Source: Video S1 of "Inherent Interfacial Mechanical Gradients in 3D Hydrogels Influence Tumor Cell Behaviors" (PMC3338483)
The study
The authors embed OSU-2 cells, human glioblastoma multiforme cells isolated from a patient, in Matrigel gels about 2 mm thick on rigid glass. They ask whether cell shape, spreading, actin organization and migration depend on height in the gel and on Matrigel concentration.

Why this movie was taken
It is one of a set of time-lapses comparing low and high planes in gels of 40, 55, 70 and 85% v/v Matrigel, plus cells on bare glass. This one is a lower plane (less than about 50 µm, counted from the first plane where cells were seen, not necessarily the glass surface) in 40% Matrigel. Cells were pre-labelled with CellTracker Green CMFDA (green, whole-cell dye), apparently overlaid on a grey transmitted-light image. Single panel, confocal microscope. Imaging began about 16 h after embedding, one image every 20 min for 12 h (36 frames in the file). The methods say gel movement was corrected by aligning the stacks. No scale bar or clock is visible.

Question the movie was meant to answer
What shapes do the cells take at this plane, and how, if at all, do they move over time?

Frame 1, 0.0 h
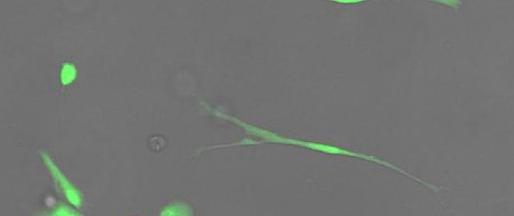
Glioblastoma cells dispersed in a soft, laminin- and collagen IV-rich Matrigel must grip the matrix through adhesions such as integrins and pull with actomyosin to spread or crawl. In other 3D systems, glioma cells typically extend a thin leading process, then draw the nucleus and cell body along behind it, squeezing through or degrading the mesh. Near rigid glass, a cell may also feel the stiff support through a thin or dilute gel, or touch it directly. The movie asks which shapes and movements result at this low plane in 40% Matrigel.

About 16 h after embedding, two cells lying wholly in view have already polarised. The central one is stretched into a slender spindle, with two processes at one end and a single long, tapering one at the other. CellTracker fills the cytoplasm, so its bright swelling is the thickest part, probably around the nucleus, while the faint tips are thin. A neighbour near the edge is a shorter, tapered cell, whereas another is compact, with no clear labelled process; it may be unspread, or extend out of this plane. A larger rounded cell is cut by the field's edge. The cells therefore differ in how far they have spread. Which end leads, and whether adhesion is to gel or glass, cannot be told from this frame.

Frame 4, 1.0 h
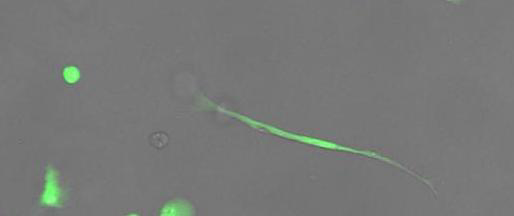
The central cell is settling a choice between two competing protrusions. It withdraws one branch of its fork, which is roughly half as long by 0.3 h and a stub by 0.7 h, and by 1.0 h the branch is absorbed into the shaft. The surviving process holds its reach and ends in a faint, broader fan, perhaps a small lamella gripping the matrix. Probably the losing branch's adhesions released and actomyosin hauled it in. The CellTracker signal along the shaft brightens, which could be cytoplasm flowing back, but the label summed over the cell rises by about a sixth too, so better focus may explain it. The body barely advances and the opposite tail stays extended, so this is a change of polarity rather than clear migration, although it makes the formerly forked end a candidate front.

The neighbouring tapered cell shortens its process and broadens, though it blurs, so tilting out of the plane may contribute. The compact cell loses its slight point and becomes round by 0.7 h, which could mean lost adhesion, early mitotic rounding or damage.

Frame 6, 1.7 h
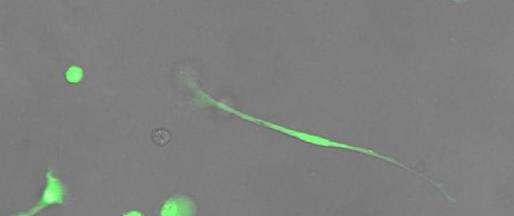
The central cell is now protruding at both ends while its body stays thin, so the polarity choice is less settled than the last note suggested. At the formerly forked end, the broad fan spreads and a faint second lobe reaches forward, toward or over a dim round feature already there at 1.0 h. The opposite process also lengthens: its tip carries a small knob at 1.3 h and reaches further by 1.7 h, so this end is actively probing rather than simply trailing. Actin-driven extension at both ends probably puts the cell under tension. The CellTracker-rich swelling shifts slightly toward the fan, a weak hint that this end is winning.

The neighbouring cell sends out a new process opposite its pointed end within 20 min, and it runs beyond the field by 1.7 h. Its sharper outline suggests that part of this came into focus. The compact cell stays round, with no sign of division or respreading.

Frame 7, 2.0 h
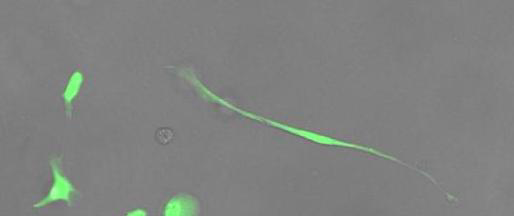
The compact cell has broken its symmetry. Within 20 minutes it changes from a sphere to a short rod and puts out a faint process ending in fine strands. Its rounding was therefore reversible, which argues against death, and no division was seen. Probably actin protrusion has found a grip on the matrix at one pole, although a cell previously seen end-on and tilting into the plane could look similar.

The neighbouring cell becomes multipolar. Its process toward the compact cell lengthens and splits at the tip, small points appear on its far side, and the process that ran out of view is drawn back into the field. It is probably sampling several directions before committing to one. The two cells' processes face each other but do not touch, so attraction is only a guess.

The central cell's fan narrows and sends a fine spike ahead, and its opposite tip flares slightly. Its body only follows a small shift shared by the field, so it is still probing without migrating.

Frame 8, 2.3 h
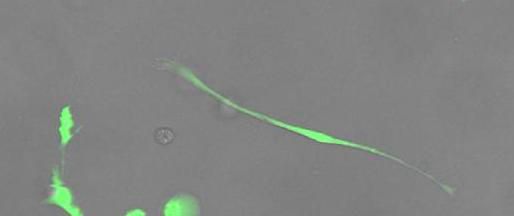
The formerly compact cell now translocates, the first clear body movement in this movie. In 20 minutes it moves about one body length in the direction of its new process, while the round cells and debris nearby stay put, so field drift does not explain it. This supports true polarisation at 2.0 h over mere tilting. Probably the process gripped ahead and actomyosin hauled the body after it; the blunt rear with no visible tail suggests weak rear adhesion. The serrated outlines may be ruffling or motion during the scan.

Its thin process now runs beside its neighbour's, though contact in depth is unproven, and a side spike probes elsewhere. The neighbour withdraws its long lateral arm and elongates away from the approaching cell, so mutual attraction looks less likely.

The central cell's fan pushes fine strands further forward, while its opposite tip pulls in slightly and straightens. That favours the fan as front, yet the body has not followed.

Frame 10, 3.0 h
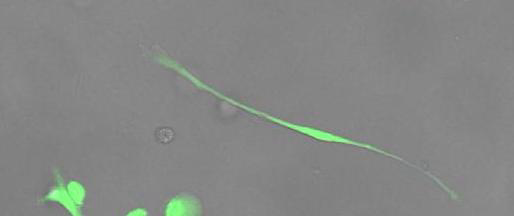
The compact cell keeps migrating until its body lies against its neighbour, advancing about one body length in each 20-minute step while nearby debris stays still. Its thin process shortens as the body closes in, and its side spike is gone by 2.7 h, fitting a leading process that grips while actomyosin reels the body along it. The serrated cell smooths into a tapered form, then an oval with no visible tail. This compact, weakly anchored travel contrasts with the central spindle.

A thin dark boundary still separates the two cells, so they have not visibly fused, and true contact in depth remains uncertain. The neighbour holds its place and keeps its process, and the mover slides past it. That reopens guidance by the neighbour, which I had called less likely; it may be using that process as a track, or simply following the matrix.

The central cell's fan advances further and its opposite tip also creeps outward, yet its body stays put: it is lengthening under opposing pulls, probably, rather than migrating.

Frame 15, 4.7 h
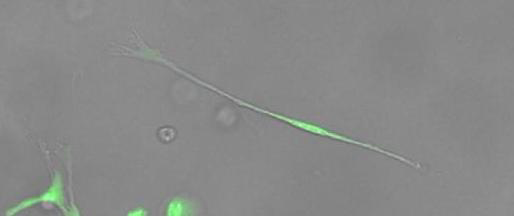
The central cell is now committing to the fan as its front. After a brief flare at 3.3 h, its opposite tip narrows and withdraws steadily from 3.7 h, while the fan advances until about 4.3 h and splays into several fine, filopodia-like strands. The retracting process straightens as it shortens, which fits release of its rear grip under actomyosin tension. The CellTracker-rich body creeps only slightly toward the fan, so this is early, slow migration at most. The cell's CellTracker signal falls by nearly half between 3.3 and 3.7 h, far more than in a rounded labelled cell nearby, while the shaft keeps its transmitted-light contrast. The cell has therefore probably slipped partly out of the fluorescence plane rather than thinned, lost cytoplasm or simply bleached.

The compact cell does not settle beside its neighbour: it slides past and has all but left the field by 3.7 h, so any contact was brief. The neighbour stays put, lengthening an arm away from that contact into a tripod shape. By 4.7 h a long, beaded strand extends beyond its upper process; it appears within 20 minutes, so fast protrusion or focus change is possible. A second process already lies along the tripod's flank at 4.0–4.3 h and by 4.7 h has grown well past it; it may belong to the departed cell.

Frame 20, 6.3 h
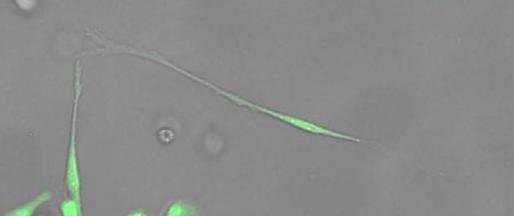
The central cell is retracting its rear faster than its body advances. Its tail shortens steadily, leaving a faint line beyond the tip that may be a retraction fibre or a track in the matrix. The front advances less and remodels, narrowing by 5.7 h and then splitting into two branches. The CellTracker-rich body creeps only slightly forward, while a small swelling forms on the shaft ahead, possibly cytoplasm moving forward. Front-rear polarity is thus clearer, but net migration remains slow.

The second strand seen at 4.7 h belongs to another spindle cell, whose body enters the field by 5.3 h; it could be the departed cell returning. Its broad process tip narrows at 5.7 h, then extends rapidly while the body nearly stalls, so protrusion and body translocation are uncoupled here too. A bright rounded body, probably another cell, lies at its rear. By 6.3 h its tip meets a branch of the central cell's fan in projection; contact in depth is unproven.

The tripod neighbour loses its upper process between 5.0 and 5.3 h and draws back to a blunt arm, perhaps because its grip failed.

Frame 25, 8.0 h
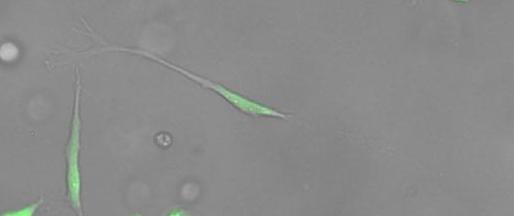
The central cell is now truly migrating: its body moves toward the forked front by rather more than a body length, while spots left along its old tail path stay put. Its rear keeps shortening while the body barely moves until 6.7 h, then the body follows, fastest between 7.3 and 8.0 h. The small swelling ahead stays nearly in place until the body reaches and merges with it, so it was not simply cytoplasm streaming forward; it may have been a local grip or wider pocket in the gel. The body becomes a broad, one-sided wedge, which fits rear release and actomyosin contraction pulling a once-stretched cell forward. A faint speckled trail remains where the tail lay, probably retraction fibres or a matrix track. Both front branches persist and extend modestly, so the cell advances without choosing one.

The other spindle's tip abuts the fan's lower branch in projection at 6.7–7.0 h, then frays and draws back by 7.3 h as its body slips back, before the tip returns at 7.7 h. A brief touch and recoil is possible, but contact in depth is unproven. By 8.0 h, CellTracker-filled cytoplasm extends forward into its process, suggesting a renewed advance. The rounded body at its rear is gone from view by 7.0 h. Rounded cells at the field's edge slip out of view slowly, in the same direction as the granular debris, so they are probably carried passively.

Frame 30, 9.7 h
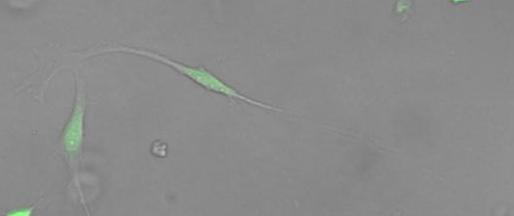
The central cell keeps migrating, now by drawing its body forward more than its tail: the CellTracker-rich body advances steadily by nearly its own length, while the rear tip lags until about 9.3 h. The wedge becomes a spindle again with a thin trailing process, so the rear was probably still partly anchored. A faint line far behind it persists and hardly shifts, favouring a retraction fibre or matrix track. The front now chooses: its straight upper branch holds to 9.0 h and is largely lost by 9.3 h, while the other curves, extends and splays into fine strands.

The other spindle's renewed advance is confirmed. Its body surges by 8.3 h, then creeps on more slowly, shortening into a teardrop with a long tail, while its leading tip briefly retracts and then returns to the fan. A side spike at 8.7 h is short-lived. The body's later dimming and blur suggest that it is also moving out of the plane. Contact remains unproven.

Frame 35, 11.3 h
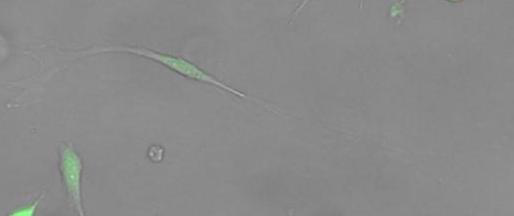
The other spindle cell reverses, while the central cell keeps its polarity. The reversing cell's body advances little until 10.7 h; its leading process pulls back slightly from the fan, and its rear process thickens. Between 10.7 and 11.0 h the leading process collapses into a blunt end and a side spike flares, gone by 11.3 h. The body slides back by about a third of its length in 20 minutes, and by as much again to 11.3 h, with nearby debris almost still. Either the front grip failed and tension through the still-anchored tail pulled the body back, or the old rear became a new front. The equal steps fit sustained pulling rather better than one quick elastic snap. Contact inhibition by the fan is possible, but contact remains unproven, and the tip had lain near the fan for hours before the body turned back.

The central cell's body advances by about two-thirds of its length, and its rear tip retracts further, straight as if under tension, leaving the faint fibre or track behind. Its fan spreads fine strands toward the field edge; a speck at one strand tip barely moves after 10.3 h, perhaps an anchored adhesion.

Thin processes from an unseen cell also enter from the upper edge.

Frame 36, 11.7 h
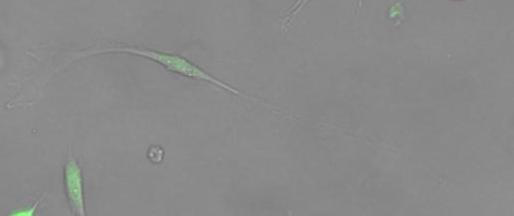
The reversing spindle cell keeps sliding away from the fan, so its reversal at 11.0 h was not a single elastic recoil. Its body, tracked by a bright CellTracker granule, moves back about a quarter of its length while the nearby debris stays put. The blunt, ragged former front tapers into a rear with a faint thread left ahead of it, probably a retraction fibre still stuck to the matrix. Sustained travel favours a true switch of polarity, with the old tail now pulling, though one more 20-minute step cannot exclude slow relaxation of tension.

The central cell continues its slow advance: its rear tip shortens again and its body creeps forward, while the speck at the fan's strand tip holds, consistent with a lasting anchor. The unseen cell's process extends further into the field with a forked tip.

At this plane, then, the two cells followed longest are spindles that probe and retract processes and move their bodies intermittently, one of them with reversal. Shapes are mixed, though: a tripod cell stayed put, a compact cell travelled fast, and rounded cells at the field's edge put out no visible process.

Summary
Glioblastoma cells in this soft gel probably grip the matrix with thin processes, then use actomyosin to pull the body along; neither adhesions nor actin were labelled. The CellTracker-filled central cell shows these steps separated in time. At 0.0 h it was a spindle with a forked end; one branch was withdrawn by 1.0 h. Both ends then probed until about 3.7 h, when the fan kept advancing and the opposite tail began retracting. The body only crept, by about one body length in total, until 6.7 h; it then covered more than that again by 8.0 h, fastest at 7.3–8.0 h, and advanced more slowly to 11.7 h, leaving a faint trail.

The compact cell rounded by 0.7 h, repolarised at 2.0 h, then crossed about one body length per 20 minutes until it slid past its neighbour and had all but left view by 3.7 h. That neighbour became multipolar but largely stayed put. A second spindle entered by 5.3 h, reached the fan in projection at 6.3–7.0 h, slipped back, advanced again from 8.0 h, then reversed from about 11.0 h.

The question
The movie answers partly. At this plane the cells followed longest are spindles with long, thin, sometimes branched processes (0.0, 4.7, 8.0 h); another is multipolar (2.0 h), one compact, and rounded cells at the field's edge show no process up to about 8 h. The spindles move, but intermittently: the central cell's body advances clearly between 6.7 and 11.7 h, the compact cell moves rapidly from 2.3 to 3.0 h, and the second spindle reverses by 11.7 h. Field drift does not explain this: spots on the central cell's trail hardly move, and the granular debris, which does creep slowly after about 6 h, is far slower than the cells and does not follow the central cell's path. Some brightness changes, such as the central cell's sudden dimming at 3.7 h, are probably focus.

In the matching movie high in a 40% gel, the cells are shorter, bear fine spikes and end mostly rounded in a cluster; on bare glass, one cell opens a broad lamella. The central cell resembles neither closely, but these are single fields. Few cells are seen, scale and depth are unknown, and contact with glass is not visible. The movies alone cannot show that height, gel concentration or actin organization causes these behaviours.

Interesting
1. The compact cell travelled without a visible tail, about twice as fast per step as the central spindle at its fastest. It could be using a weakly adhesive, contractile mode. Confidence in the speed difference is high, in the mode low. Test: image actin and myosin in 3D, and inhibit ROCK, integrins or proteases separately.

2. The central cell left a faint line that persists at 11.7 h, well behind its tail, and hardly shifts. It could be retraction fibres or remodelled matrix, perhaps a track for later cells. Confidence is high that a trail exists, low on its nature. Test: label membrane and laminin, and watch whether followers reuse it.

3. The second spindle reversed after its tip lingered near the central cell's fan. This could be contact inhibition, failed front adhesion or a spontaneous polarity switch. The reversal came about four hours after the tip first reached the fan, which fits a prompt contact response poorly, although a smaller slip at 7.3 h closely followed that first approach. U87 glioma cells forced into a bipolar shape on fibronectin patterns move back and forth, driven by actomyosin (PMC3972233), so a switch need not involve a partner. Confidence in the reversal is high, in contact low. Test: compare reversal rates for isolated and meeting cells in z-stacks, or laser-cut the leading process to see whether recoil alone reproduces it.

